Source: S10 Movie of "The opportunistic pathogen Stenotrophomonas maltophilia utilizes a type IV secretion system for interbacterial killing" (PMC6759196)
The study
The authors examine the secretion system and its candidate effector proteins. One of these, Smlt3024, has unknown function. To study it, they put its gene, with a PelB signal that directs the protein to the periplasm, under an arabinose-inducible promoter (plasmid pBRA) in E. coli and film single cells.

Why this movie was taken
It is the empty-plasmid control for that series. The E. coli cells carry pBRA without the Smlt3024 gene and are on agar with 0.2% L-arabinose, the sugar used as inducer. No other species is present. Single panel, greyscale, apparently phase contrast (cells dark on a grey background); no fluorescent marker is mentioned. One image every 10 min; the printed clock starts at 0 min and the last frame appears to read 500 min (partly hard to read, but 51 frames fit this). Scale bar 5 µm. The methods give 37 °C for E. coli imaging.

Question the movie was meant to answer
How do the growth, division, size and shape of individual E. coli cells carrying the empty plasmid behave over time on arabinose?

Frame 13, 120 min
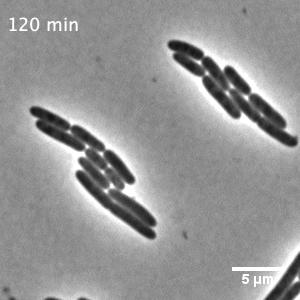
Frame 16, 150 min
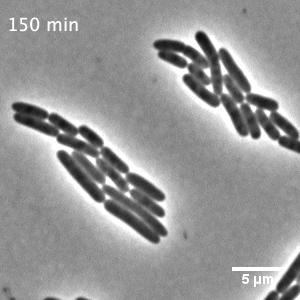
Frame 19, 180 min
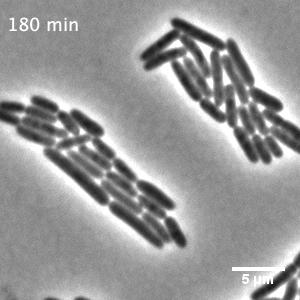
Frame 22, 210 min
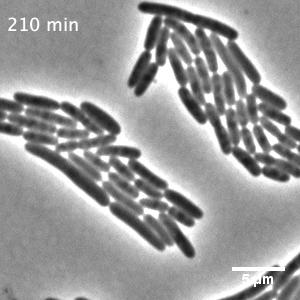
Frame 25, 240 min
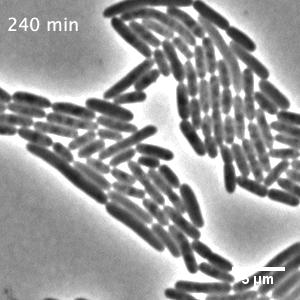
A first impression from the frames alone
A defect seems to run in one family: delayed division, then slowed growth, then shrinkage or lysis. Seen: by 100–120 min one cell divides into unequal daughters while its sister elongates to about 9.5 µm. That filament divides by 130 min, but one daughter then stays near 6.4 µm for an hour or more and later vanishes. The other reaches about 9.7 µm, stops and shortens. Both border open agar, and nearby cells keep dividing. Inference: slow elongation precedes the probable lysis by more than 60 min, so loss of growth could predict death. DNA damage, plasmid burden, aggregates or inherited envelope damage are all possible. The Smlt3024 gene is absent. One family is a single example.

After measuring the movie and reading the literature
Control bacteria stall, mostly within one family
In a control movie described as normal growth, all five tracked descendants of one of three starting E. coli cells stopped growing within about four hours and one then burst, while at least four cells from the other two families also stalled, so the fault is concentrated in one family but not confined to it.

First, the limits. Cause could not be tested: the movie has no reporter, no replicate of this condition exists, and only one of three founders shows the strong pattern.

The movie is a control that its authors call normal, and most cells do lengthen at about one per hour. The first reader picked one family near the lower margin, and its numbers hold. The lower cell of that family reaches 9.7 µm before dividing at about 130 min. One daughter nearly stops at 6.4 µm by about 160 min and is a pale ghost by 250 min, which looks like lysis. The other reaches 9.8 µm, stops at 220 min, then loses about 9% of its length and darkens, but is not seen to lyse.

Following the rest of the family makes the case stronger. The smaller upper daughter stays near 4 µm for 160 min. The larger divides once more and both products stay flat. All five descendants stall, at staggered times, and three of them are inside the colony. Neighbours touching them go on dividing.

Following other families makes it narrower. At least two cells in each of the other two stall for 80 min or more, at least four of about 49 cells. The reader's own refutation test is thus partly met: concentrated, not confined. One lysis in nine stalled cells does not make arrest a predictor of death.

By one automatic rule, the main movie has ten flat tracks, nine of them 9 frames or longer; the glucose movie has two, both at the minimum of seven frames. That shows the tracker does not invent long stalls freely, but sugar and plasmid insert both differ.

The most likely account, inferred, is a defect inherited from this founder. Plasmid loss under selection would fit the stagger, but drug in this pad is not stated. Pole ageing gives such arrests, yet here both sisters stall. DNA damage suits the long cells only. Coincidence in one family remains possible.

The paper's stills include these cells without comment. Its Fig 5C plots a few non-dividing E. coli in another experiment, so sporadic stalling is not surprising. The nearest study, Stewart and colleagues, saw it in about 0.05% of cells. What is left is one dense, family-clustered example. It is chiefly a caution: a growth control contains stalled cells in a study whose effect of interest is growth stasis.

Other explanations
Percentages are for the specific cause and overlap with the inherited-defect account. None was tested with a reporter.
1) Plasmid loss with drug in the pad (about 20%). For: staggered stall over generations. Methods name spectinomycin for E. coli and a pBAD24-derived pBRA. Against: pad drug is not stated for this movie; other imaging was made drug-free.
2) Old-pole ageing or inherited aggregates (about 15%). For: PMC546039, arrests biased to old poles. Against: both sisters stall (BR-L with BR-R, AL with AR). Pole ages were not tracked.
3) DNA damage/SOS (about 10%). For: A and AL reach 9.7-9.8 µm. Against: BL, BR-L and BR-R stall at ordinary length.
4) Arabinose, light or pad effect as trigger (about 10%). The glucose movie has fewer flat tracks (2 vs 10), but plasmid insert and sugar differ together, one field each. Spot growth on arabinose is normal.
5) Edge or crowding (about 5%). Against: 3 of 5 founder-2 cells are interior, neighbours grow.
6) Independent coincidence of sporadic arrests (about 10%): cannot be excluded with one family.
7) Measurement artefact (<5% for the stall itself). The same code follows growing cells; contours were inspected. AL's shrinkage is less certain, since halo and bending affect its outline.

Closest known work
PMC546039 (Stewart 2005, opened), nearest: growing E. coli microcolonies in which 16 cells ceased growing and never resumed, about 4.6e-4 of cells, biased to old poles. Same: arrest within a growing colony. Different: here about 9 of 54 visible cells, and one founder's whole progeny, sisters included. The fractions are not measured alike.
PMC10899753 (opened): time-lapse of plasmid loss; toxin-antitoxin plasmids give arrest, filaments and death, empty-vector loss does not. Different: forced curing, addiction system.
By abstract only: PMC6792439, PMC12456302, PMC6122811.
Left as new: one descriptive case of arrest across a whole founder family in an empty-plasmid control.

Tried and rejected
'One family only': rejected, at least 4 stalled cells in the other two. 'Mainly outer cells': rejected for founder 2, 3 of 5 interior; the stalls counted in founders 1 and 3 are mostly at the margin. 'Arrest predicts lysis': 1 of 9. 'Slow early growth forecasts it': dropped, 3 founders only.
Went against or weakened the reading: 2 short flat tracks in glucose; glucose also has slow or negative automatic rates, partly link errors; some automatic track starts are identity swaps, e.g. the frame-18 start of BR-R; after frame 26 BR-R cannot be followed with confidence; resumption after about 300 min cannot be judged because the colony becomes multilayered. Fig 5C shows that sporadic non-division is ordinary.
Tests that cannot be run here: replicate founders, plasmid, SOS or aggregate reporters, pole ages. Searches cover titles and abstracts only.

